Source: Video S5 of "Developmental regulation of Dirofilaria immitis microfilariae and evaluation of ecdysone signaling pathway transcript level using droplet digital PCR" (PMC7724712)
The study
The authors take microfilariae of the dog heartworm (Missouri strain) from dog blood, culture them under conditions meant to resemble the mosquito host, and ask what affects their development, including ecdysone signaling.

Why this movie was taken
To follow live larvae over time. Microfilariae were cultured with Anopheles gambiae 4a-3B cells at 26 °C in 5% CO2 and imaged in an IncuCyte ZOOM (20× stated). Single greyscale transmitted-light panel, no fluorescent marker. Scale bar 200 µm; printed field 0.85 × 0.63 mm. The printed clock reads day 0, 2:40 in the first frame and day 1, 6:20 in the last; whether it runs continuously, and the larvae's age at clock zero, are not known. Many frames are repeats.

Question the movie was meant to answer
Do the shape, size and outer surface of the larvae change over time in culture, and is any cuticle shed?

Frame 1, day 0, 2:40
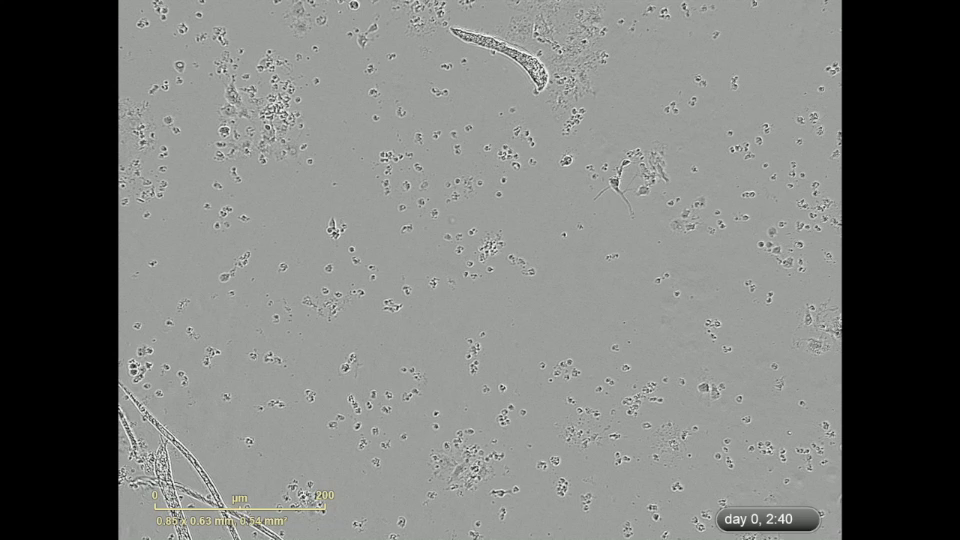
Dirofilaria immitis microfilariae are first-stage larvae that circulate in dog blood and stay developmentally arrested until a mosquito ingests them. In the vector they enter the Malpighian tubules, shorten and thicken into a "sausage" L1, then grow and moult twice to reach the infective L3. Ecdysone signalling is a candidate control of that programme. This culture substitutes insect temperature and 4a-3B cells, a hemocyte-like mosquito line [PMC9749150] that may supply nutrients or signals. It asks whether larvae remodel their bodies and shed cuticle outside a mosquito.

The larvae already differ in form. Several slender ones, roughly 8–10 µm wide with their bright margins, cross one another and run out of the field, keeping a microfilaria-like shape. Beside them lies a broader, granular body, only partly in view; a clear, pointed cap extends beyond its granular tip to the nearest slender worm, and could be a lifted surface layer or a cell process. A separate larva, about 137 µm long and 20 µm wide in its broad half, with one tapered end, resembles a sausage-stage L1. In mosquitoes such remodelling takes about 3–6 days and gives larvae 122–215 µm long [PMC5319011], so these larvae probably spent time in culture before clock zero, though damage or contraction could also shorten a worm.

The mosquito cells are sparse, mostly rounded and clumped, with some granular patches that may be spread cells or debris. No cuticle is clearly being cast, and one still cannot show which larvae are alive.

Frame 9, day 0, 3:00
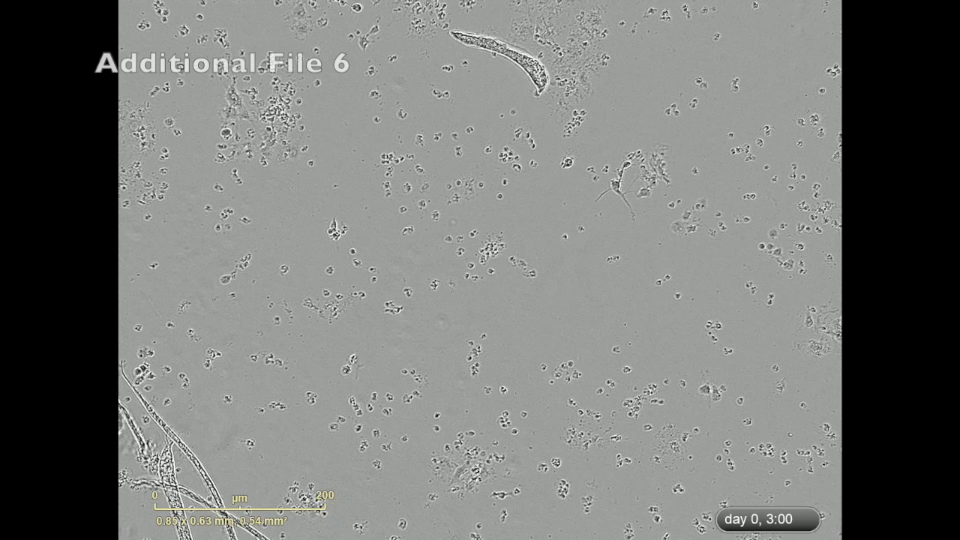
The slender microfilariae are changing posture while the sausage-like larva stays still, so at least one of the slender worms is probably alive. Over 20 minutes, one crossing worm's visible end near the field edge advances roughly 20 µm and its body curves differently, while mosquito cells away from the tangle keep their arrangement. A drift of the medium would be expected to carry loose cells too, so bending by the body-wall muscles against the pressurised body cavity is the likelier cause. Neighbouring worms could still have pushed this one, and some cells beside its tip look shifted, probably by contact.

The thick larva keeps the same curve, width and granular interior. In the same study's sausage-stage recordings, one larva keeps its pose while neighbours bend and travel, so stillness is compatible with that stage but not a mark of it; a dead or damaged worm would look the same. No growth or cuticle separation is evident, as expected over so short a time.

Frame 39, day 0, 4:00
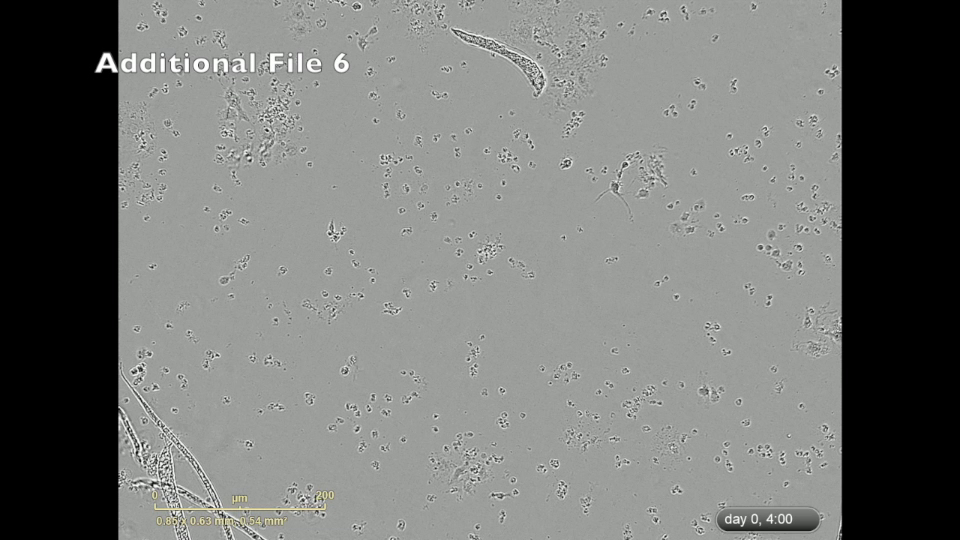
Over this hour the mosquito cells are more active than the larvae. In one small clump, a cell lengthens its pointed process by 3:20 and has drawn it back by 4:00, while its neighbours keep their places. Growth and retraction on this timescale probably reflect actin-driven probing of the substrate, as expected of hemocyte-like cells. In a granular patch, a conspicuous rounded cell loses its compact outline between 3:20 and 3:40, and cells along the patch's lower edge rearrange. It may have flattened or moved, though lysis is possible. At least some patches therefore contain spread, living cells rather than only debris, so some of the co-culture is viable enough to influence the larvae.

The slender microfilariae nearly hold their posture, so the earlier bending has not visibly continued and may be intermittent. The sausage-like larva moves only with the whole field, a stage shift, and shows no clear growth, bending or cuticle loosening; its viability remains unresolved.

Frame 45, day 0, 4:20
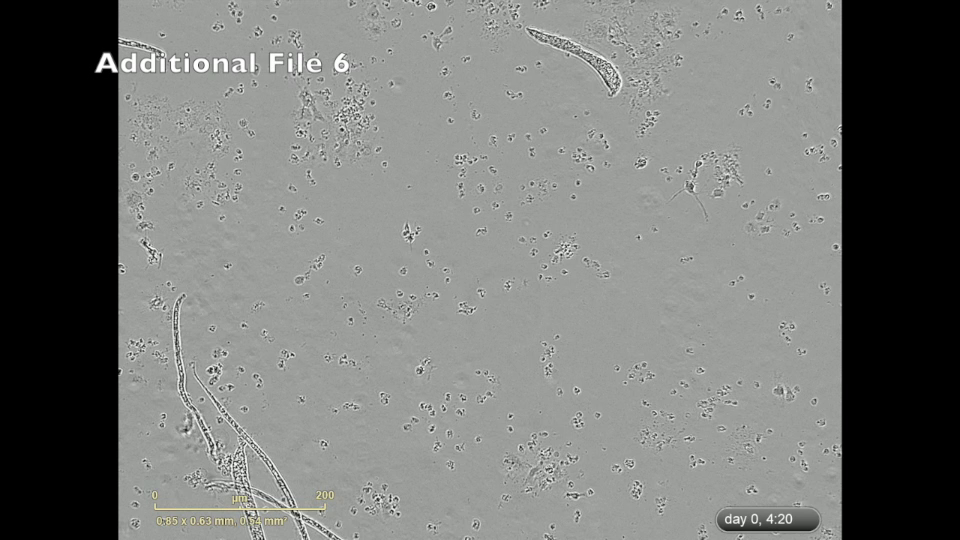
The larvae hold their posture over these 20 minutes. The field has shifted by about 90 µm, carrying cells and worms together, so the newly exposed worm parts are not growth or arrivals. Measured against neighbouring mosquito cells, the crossing microfilariae and the sausage-like larva keep the same curves and widths. Muscle activity in the slender worms therefore still looks intermittent, though a single 20-minute interval would miss brief bends that return to the same pose.

The wider view adds anatomy. One slender worm narrows to a fine tip, probably its tail, while another, visible for about 200 µm, stays nearly even in width to a blunter, slightly hooked end. A further slender larva lies at the opposite corner of the same edge. Several larvae thus keep microfilaria-like proportions beside the thick one, suggesting that development is uneven within this culture, unless the thick form reflects damage. No detached cuticle or clear loosening shows along the exposed surfaces.

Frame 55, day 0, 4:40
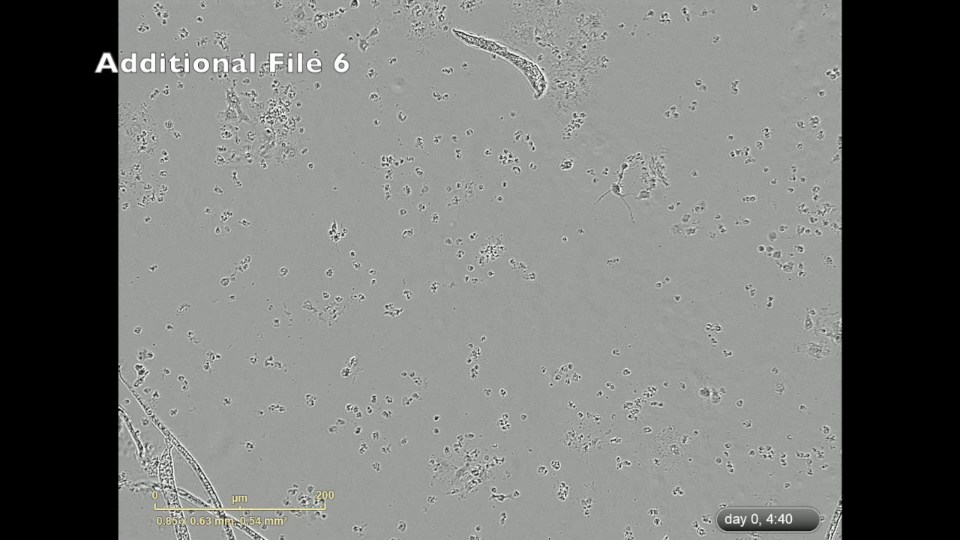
The larvae again hold still while the stage carries the field about 90 µm back, so the departure of the hooked worm end and tapered tip at one side, and the new worm segment at the other, reflect framing rather than crawling. Measured against neighbouring mosquito cells, the crossing microfilariae keep their crossing point and curvature, and the sausage-like larva keeps its bend, width and granular interior. For the slender worms, quiet muscle or bends that return between captures remain possible. For the thick larva, stillness still cannot separate a sausage-stage L1 from a dead worm.

The mosquito cell beside the ring-like patch keeps its two long processes, one roughly 35 µm, in nearly the same place. They are probably anchored to the substrate, unlike the process that extended and retracted within an hour earlier. The patch beside it may be rearranging slightly. No cuticle loosening is evident, which one quiet interval cannot rule out later.

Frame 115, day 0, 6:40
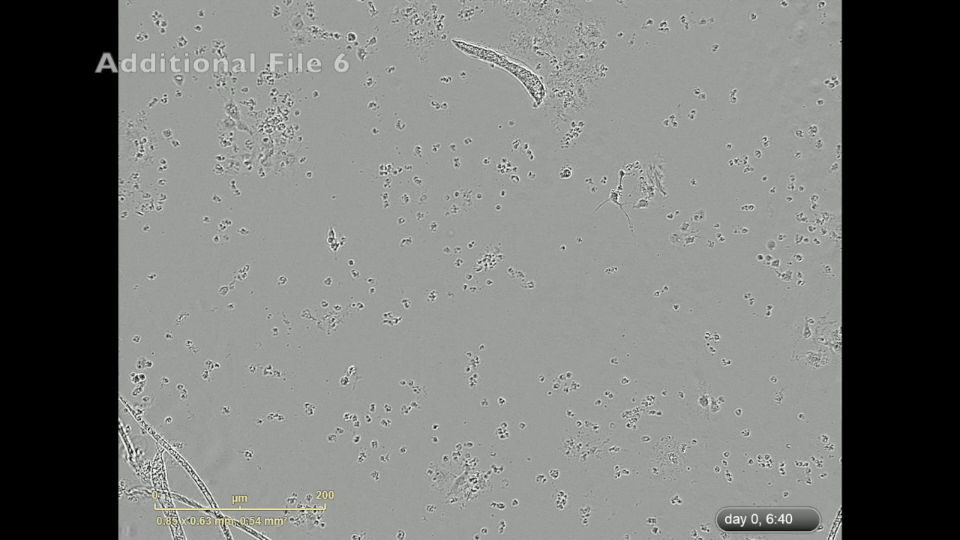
The mosquito cells go on remodelling their shape over these two hours, while the larvae change little. The small clump that probed earlier does so again: its cell has a short process at 5:20, draws it out to a long point by 6:00, and has partly shortened it by 6:40. A second cycle in a cell that keeps its place makes drift or passive tethering unlikely, and fits repeated actin-driven protrusion with continued adhesion. The cell beside the ring-like patch keeps its two long processes ending in nearly the same places, supporting the idea that they are anchored. The ring keeps its open outline, although the link between this cell and its rounded neighbour on the rim thins into a narrow stalk, as if the two were under tension.

Relative to nearby cells, one crossing microfilaria lies at a shallower angle near the field edge, a small posture change consistent with slow or intermittent muscle activity, or with a push from a neighbour outside the field. The sausage-like larva shows no clear growth or cuticle loosening, so its viability stays unresolved.

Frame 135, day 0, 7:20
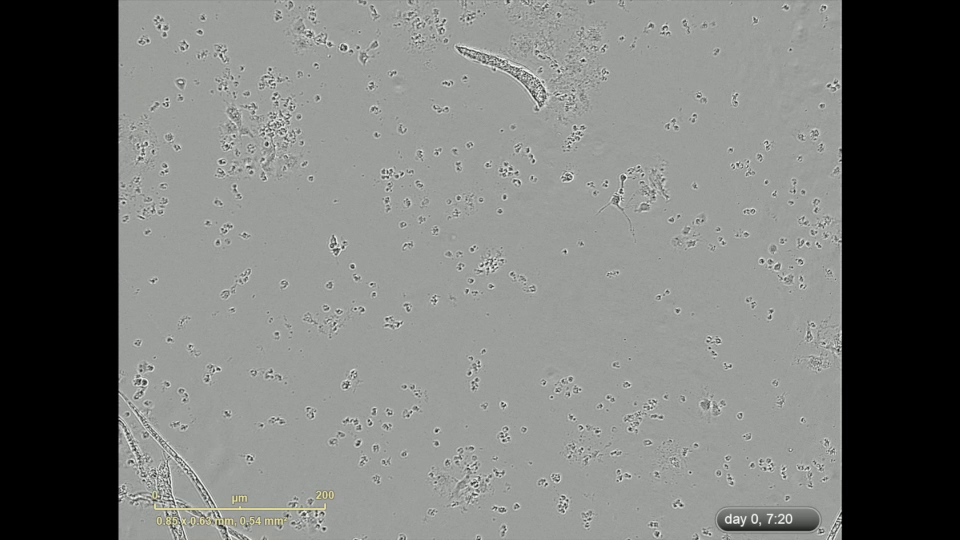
The probing mosquito cell runs through another, faster cycle. Short at 6:40, it has drawn out into a fine point at both ends by 7:00 and pulled both back by 7:20, without leaving its clump. Extension and retraction within two 20-minute captures mean that sparse sampling could miss whole cycles, so its earlier activity was probably underestimated. Near-synchronous withdrawal at opposite ends suggests a cell-wide rise in actomyosin contraction or loss of tip adhesion, though one cycle cannot tell these apart. The cell beside the ring-like patch keeps both long processes.

After allowing for a few micrometres of field shift, the crossing microfilariae lie at slightly different angles near the edge by 7:20, consistent with continued slow bending or a neighbour's push. The sausage-like larva's tapered end may have dipped by 2–3 µm while its broad end stayed put, with a slightly smoother outer curve. That is too small to establish muscle activity. No growth or loosened cuticle is evident.

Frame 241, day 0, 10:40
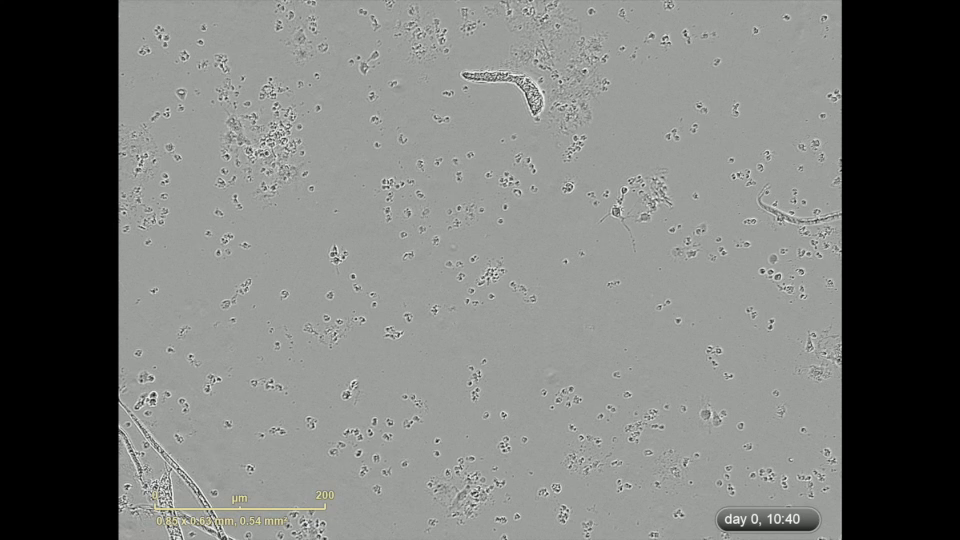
The sausage-like larva now bends and shortens, the first strong sign that it is alive. Its posture holds until 7:40, changes clearly by 8:20, then tightens more slowly into an elbow by 10:40. Relative to nearby mosquito cells, its tapered end swings about 25 µm while its broad end moves less, so field shift cannot explain it. Its midline also falls from about 135 to 115 µm, with both the outer and inner edges of the bend shorter than before. Nematodes have longitudinal body-wall muscles, and contraction on both sides against the pressurised body cavity, stronger on one, would probably bend and shorten the worm this way. Slow loss of turgor, tilt, or traction from the adjoining cells could also contribute. This is too fast to read as development. Earlier stillness therefore reflected low activity more likely than death.

A slender larva enters beside the field edge at 9:40, hooked end leading, and exposes roughly 100 µm by 10:40 with little field shift. This implies crawling or body swinging. The slender worm at the lower corner left view by 8:20 and could be the same animal. Neither larva shows evident cuticle shedding.

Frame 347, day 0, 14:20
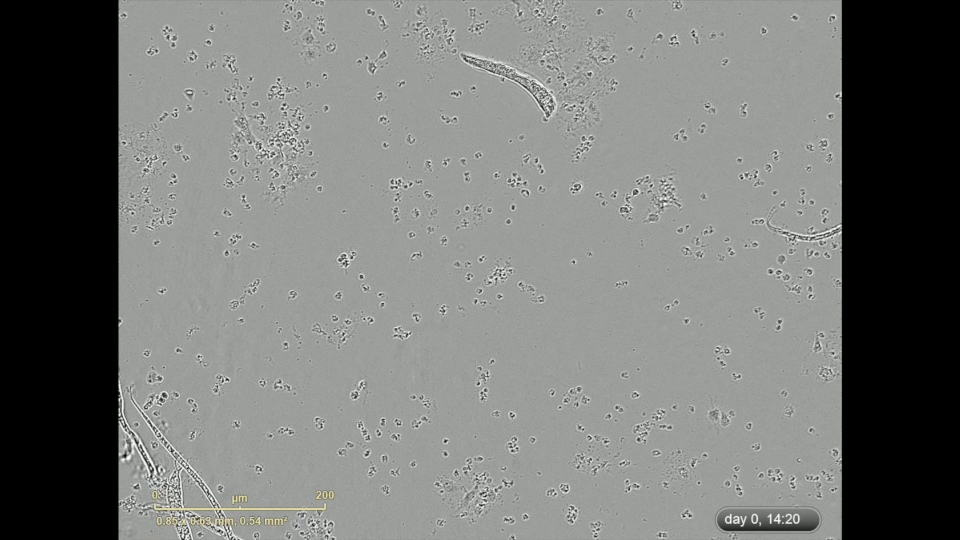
The sausage-like larva straightens out of its elbow and regains its length, so the earlier bend and shortening were reversible. Measured against nearby mosquito cells, its tapered end swings back by roughly 25 µm while its broad end moves less. The elbow opens after 11:20, is a gentle curve by about 13:00, and then changes slowly. The midline returns from about 115 to 135 µm, its value before the bend. Relaxing body-wall muscle, with recoil from the pressurised body and cuticle, would do this and explains both changes together. Recovery weakens the turgor-loss explanation, although traction from adjoining cells remains possible. A return to the former length is not growth.

The hooked slender larva takes a new, shallow curve by 11:20 and then largely holds it, while the crossing microfilariae also change posture, consistent with intermittent muscle activity.

The mosquito cell beside the ring-like patch loses both long processes between 14:00 and 14:20, so its anchorage was long-lived but not permanent. A fragment stays on the substrate where the longer process ended, and the cell body turns irregular, so the process probably broke off under tension rather than releasing its tip; cell damage is possible. No larva shows evident cuticle shedding.

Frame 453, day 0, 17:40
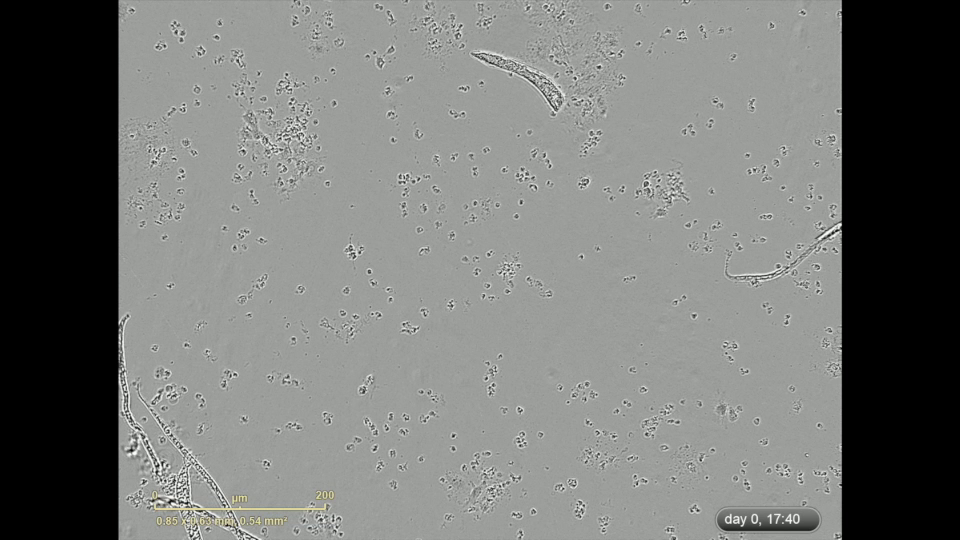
The hooked slender microfilaria makes the largest move of this interval, sustaining its activity rather than only twitching. It holds its shallow curve until about 15:20, then by 16:00 has pushed inward and taken an S-shaped posture, and it advances again through 17:20 and 17:40. Against nearby mosquito cells, its tip travels roughly 85 µm and exposed length rises by more than half, so body-wall muscle waves or swings probably drive it. No growth needs to be invoked.

The sausage-like larva has no comparable activity: after correcting for a field shift of about 10 µm, it keeps its gentle curve, and its length (about 130 µm) and width change by only a few per cent. A slender end newly visible beside the tangle lies so close to the field edge that this shift may account for its appearance.

At the ring-like patch, the cell that had lost its processes probably moves about 25 µm along the rim to lie against its rounded neighbour, closing the ring on that side, perhaps by adhesion and contractile pulling; the far side keeps its place. A small clump elsewhere sends out fine processes by 17:20. No shed cuticle is evident.

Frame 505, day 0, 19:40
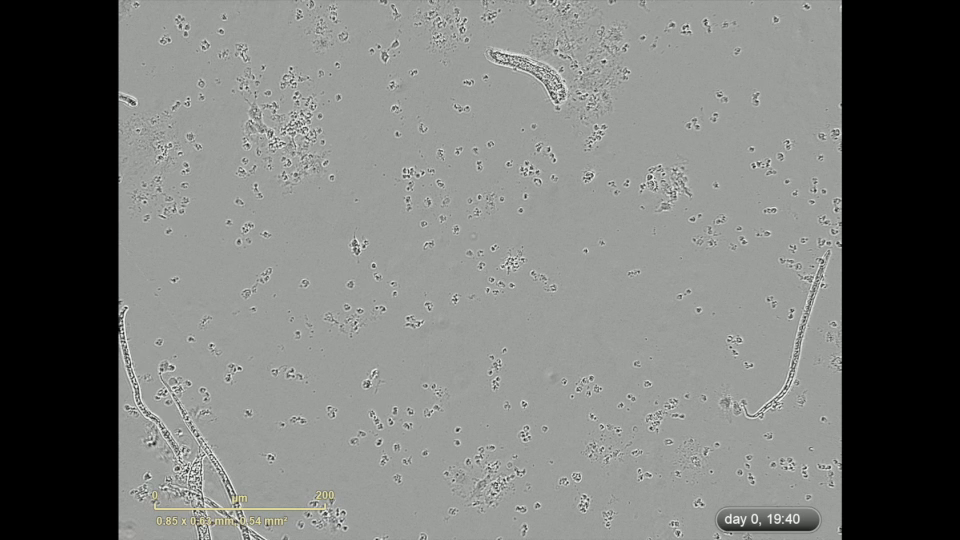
Two larvae are now clearly active. The hooked slender microfilaria travels fastest up to 18:40, slows by 19:00 and then nearly holds its pose. Against nearby mosquito cells, its hooked end moves roughly 190 µm and its whole body enters view, probably driven by body-wall muscle waves. A small clump of mosquito cells rides along at the same place on its body, near the hooked end, so these cells adhere to it. At about 235 µm it is shorter than the roughly 300 µm of circulating microfilariae [PMC3598535], perhaps from early remodelling, although contraction or an out-of-focus end could also explain this.

The sausage-like larva gradually shortens by about 11%, from 128 to 114 µm, mainly until 19:20, and thickens slightly. Longitudinal muscles contracting around a fluid core of constant volume would do this; tilting could contribute. Its tapered end draws in and turns blunt, and by 19:20 the granular body stops about 5 µm short of a pale rounded outline. This clear cap could be a surface layer beginning to lift, or a change of tilt or focus at the tip. From 18:00 a short straight spine also shows beside the broad end, perhaps the pointed tail.

One crossing microfilaria bends its fine tip about 20 µm by 18:20. A blunt worm end genuinely enters at the opposite edge by 19:20, whereas the neighbouring edge worm's disappearance and return follow field shift. No cuticle is cast.

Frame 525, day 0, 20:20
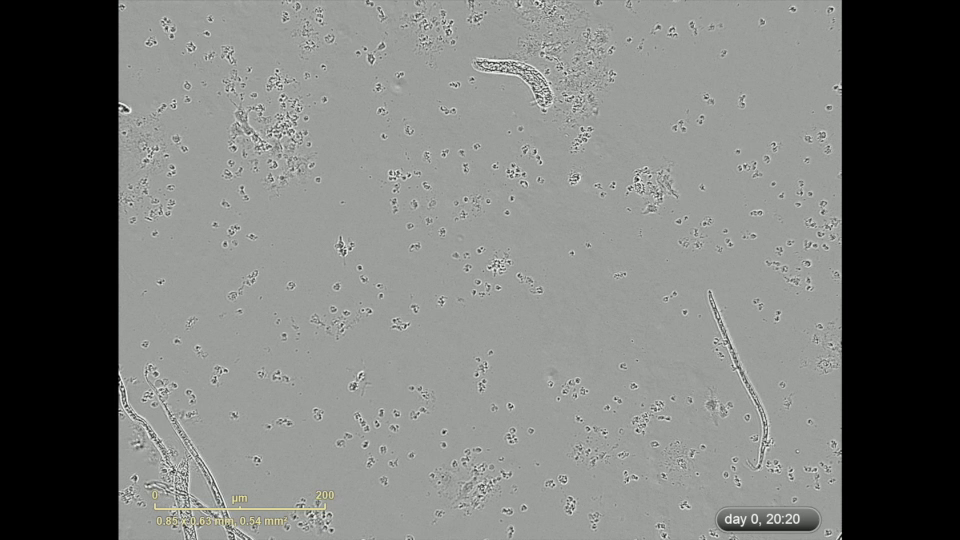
The hooked slender microfilaria stays the most active larva, now turning its whole body as well as travelling. Measured against nearby mosquito cells, its free end sweeps about 100 µm by 20:00 and slows to about 40 µm by 20:20, while the hooked end shifts roughly 35 µm in each step. Unequal movement of the two ends points to body-wall muscle bending rather than drift. The clump of mosquito cells stays fixed on its body through this sweep, so its hold survives vigorous movement. Body length holds at 230–235 µm through these postures, which weakens the earlier idea of brief contraction or an out-of-focus end; a genuinely shorter body is more likely. The hooked end tapers finely, so it is probably the tail, and the worm may be thrashing or moving tail-first.

The sausage-like larva bends again: its far end dips about 10 µm, mostly by 20:00, while the end beside the cell patch stays put. It remains short and thick, consistent with sustained contraction, and the clear cap persists at its blunt tip. Field shift explains the edge worm's loss of exposed length. No cuticle shedding is evident.

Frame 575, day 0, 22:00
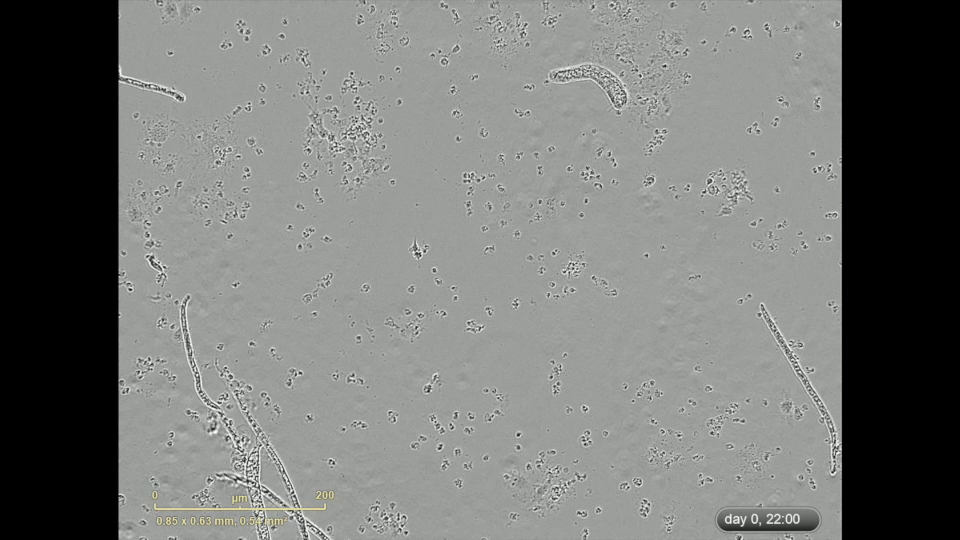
Both mobile larvae slow down, and their muscles now mainly adjust posture. Measured against nearby mosquito cells, the hooked slender microfilaria's tail shifts slightly by 20:40; its opposite end then swings about 30 µm, mainly between 21:00 and 21:40. That is far less than its earlier 100 µm sweep, so a bout of activity is probably subsiding. Its tail folds back on itself by 21:40, so the shorter outline then is not a loss of length.

The sausage-like larva arches mostly by 20:40 and then largely keeps the pose. Its far end dips about 10 µm and stays blunt, with a clear rim about 5 µm deep between the granular body and the outer outline. The rim has now lasted over two hours and through a change of posture, which makes a passing tilt less likely and a loosened surface layer more plausible, though optics could still produce it. Muscle could hold the bend, although the adjoining cells may help to brace it; body length stays near 113 µm.

By 22:00 the field has shifted about 90 µm, exposing a crossing worm's blunt end. The worm at the upper edge shows more body, yet its tip has actually withdrawn about 25 µm, implying movement in that larva too. No cuticle is cast.

